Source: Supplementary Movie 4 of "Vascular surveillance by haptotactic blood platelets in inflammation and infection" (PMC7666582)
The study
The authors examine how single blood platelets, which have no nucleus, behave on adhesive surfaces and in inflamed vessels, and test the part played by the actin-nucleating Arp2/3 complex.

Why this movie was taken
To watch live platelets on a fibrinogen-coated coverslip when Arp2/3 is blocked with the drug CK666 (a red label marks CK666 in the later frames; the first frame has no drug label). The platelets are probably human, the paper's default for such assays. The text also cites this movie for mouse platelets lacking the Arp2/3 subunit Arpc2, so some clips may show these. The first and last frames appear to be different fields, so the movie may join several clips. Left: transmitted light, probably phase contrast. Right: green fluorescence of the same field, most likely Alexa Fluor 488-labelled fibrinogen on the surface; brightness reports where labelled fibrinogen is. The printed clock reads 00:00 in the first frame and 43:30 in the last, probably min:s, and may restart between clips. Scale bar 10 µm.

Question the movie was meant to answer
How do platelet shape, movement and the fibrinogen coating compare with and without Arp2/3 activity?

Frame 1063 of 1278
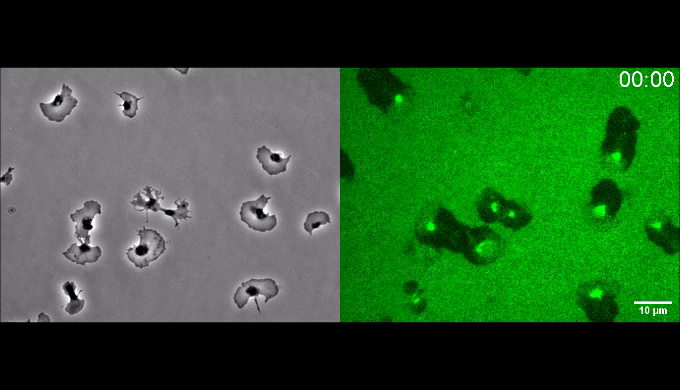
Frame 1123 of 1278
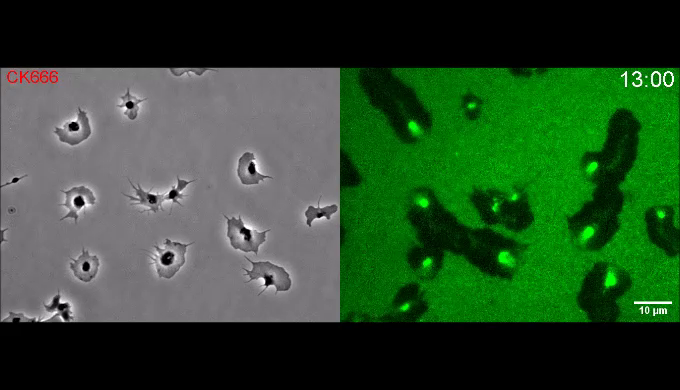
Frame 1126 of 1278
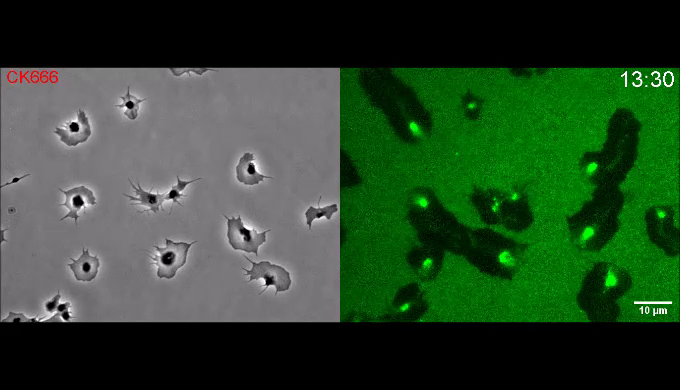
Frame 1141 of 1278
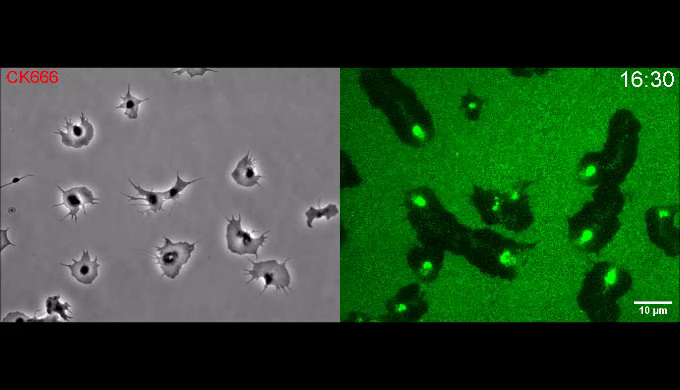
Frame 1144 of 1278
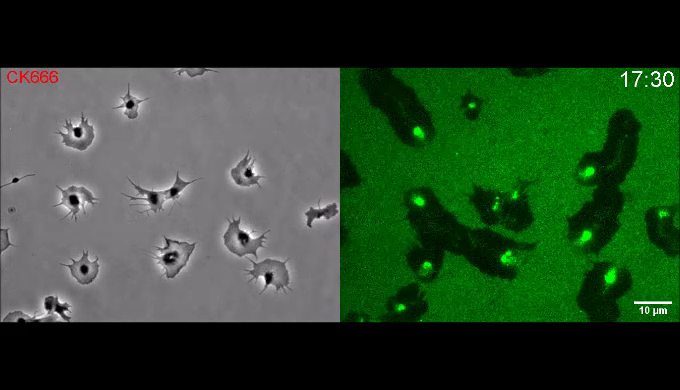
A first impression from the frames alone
A crawling platelet turns aside when its track meets a neighbour's stripped ground. At 00:00–03:00 the fibrinogen clump sits at the lower end of a long, roughly straight track that leads toward the neighbour's cleared patch. By 10:30 the two cleared areas have joined, and the clump has moved out sideways into intact coat. It then continues slowly in that new direction and never enters the joined clear zone. The earlier notes record the joining but not the turn. A platelet that needs bound fibrinogen for αIIbβ3 traction could be steered by the coat that it and its neighbours have removed, a self-generated adhesive gradient that would also spread cells over fresh ground. Steering by the coat is inference. The turn falls between 03:00 and 10:30, so it probably began before the CK666 label, but the sparse frames cannot exclude a drug contribution.

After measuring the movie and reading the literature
Crawling platelet turns at a neighbour's stripped ground
One crawling blood platelet swerved sideways within about a minute of its cleared track merging with ground a neighbour had stripped of fibrinogen; other platelets lean the same way, but only about half of the encounters counted gave a clear turn away, and the source paper already proposes steering by removed fibrinogen.

Platelets crawling on fibrinogen pull the coat off the glass, gather it into a bright clump and leave a dark track. Did one platelet turn because it reached ground a neighbour had stripped?

The turn is real, in one cell. With drift removed, the upper-right platelet's clump moves down-left for six minutes, swings about 70° to up-left from 06:30 to 10:30, then resumes down-left. It is a jog, not a lasting new heading. The gap between the two cleared areas reaches zero at 06:00-06:30, just as the clump swings; the CK666 label comes three minutes later. The corner of the cell at the border shrivels into a tail and the corner on intact coat takes over, with the neighbour's body 7-9 µm away.

How general is it? Not a rule. Of 17 automatic encounters in 13 cells, 10 gave a turn of at least 30° away, 2 toward and 5 none. Without three cells whose stripped ground was poorly assigned, the count is 5 away, 1 toward and 5 none, in 10 cells. Turns were not reliably larger at borders (8 cells, p = 0.15), and sharp turns also happen far from one.

What holds is a bias in direction. Turns lean away from foreign stripped ground in 15 of 16 cells, against a shuffled null near chance, and in 14 of 15 without the target. Movie 2, without drug, shows it alone (10 of 11 cells). When the track's owner is more than 8 µm away it weakens but remains: 7 of 11 cells, 21 of 34 non-overlapping steps, p = 0.017. The last clip alone is too small (4 of 4 cells, not significant).

The best explanation is local haptotaxis: a lobe without ligand fails and the other leads. Cause is untested, since these movies hold no printed bare border. Chance turning is the main rival; a short-range cue from the neighbour is another.

Most of this is in the source paper. Platelets change direction at printed borders (Fig. 3d,e), as do Cyfip1-lacking ones (Fig. 6i), and the Discussion names 'self-generated haptotactic gradients' made by depleting weak ligand. What I did not find, in the passages and figures seen, is one platelet's track steering another. That is a modest extension of a known idea. Whether it spreads platelets over fresh ground was not measured.

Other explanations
1. Spontaneous turn coinciding with the border (about 0.2 for this cell). For: 7 of 220 steps with no foreign border nearby were turns over 60°, in 4 cells; another cell in the clip bent about 40° in the same window with no measured encounter; 5 of 11 clean encounters gave no turn. Against: one-minute coincidence, collapse of the correct lobe, direction bias.
2. Short-range contact or secreted cue from the neighbour (about 0.08). For: in Movie 2 the bias is weaker when the owner's clump is over 8 µm away (7 of 11 cells; 9 of 11 with no distance limit, non-overlapping). Against: it remains above the null (p = 0.017); bodies 7-9 µm apart here. Filopodia below resolution are not excluded.
3. CK666 (about 0.01): the turn precedes the label by about 3 min.
4. Drift or clump sliding (<0.01): corrected, and the phase image turns too.

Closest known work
PMC7666582 (source; opened): same cell and coat, turning at lower density, and self-generated gradients by ligand removal. Different: its measured borders were printed, and it does not describe one platelet's stripped ground steering another. What is left as new is only that neighbour-to-neighbour case. Not opened, openings only: PMC9139458 (platelet haptotaxis on IgG micropatterns), PMC13076747 (microglia remove immobilised iC3b and show haptotaxis). Gaertner 2017 Cell was seen only as a citation.

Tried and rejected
Phase segmentation of the target cell broke up between frames, so clump tracks plus phase pictures were used. Residence on foreign ground (42 of 650 clump positions in Movie 2) comes from three cells: 33 from one isolated cell, 7 from one of a touching pair, 2 from one other; the first is probably an ownership error, so 'never cross' is not claimed. My first draft's '14 of 14 large turns away' left out the touching pair; with it included, one pair cell turned 79° toward, so that figure is withdrawn as a headline. It also used overlapping steps. The claim that tracks divide up the surface is dropped. Large turns are not confined to borders. A check stopped on a formatting error after saving rows.

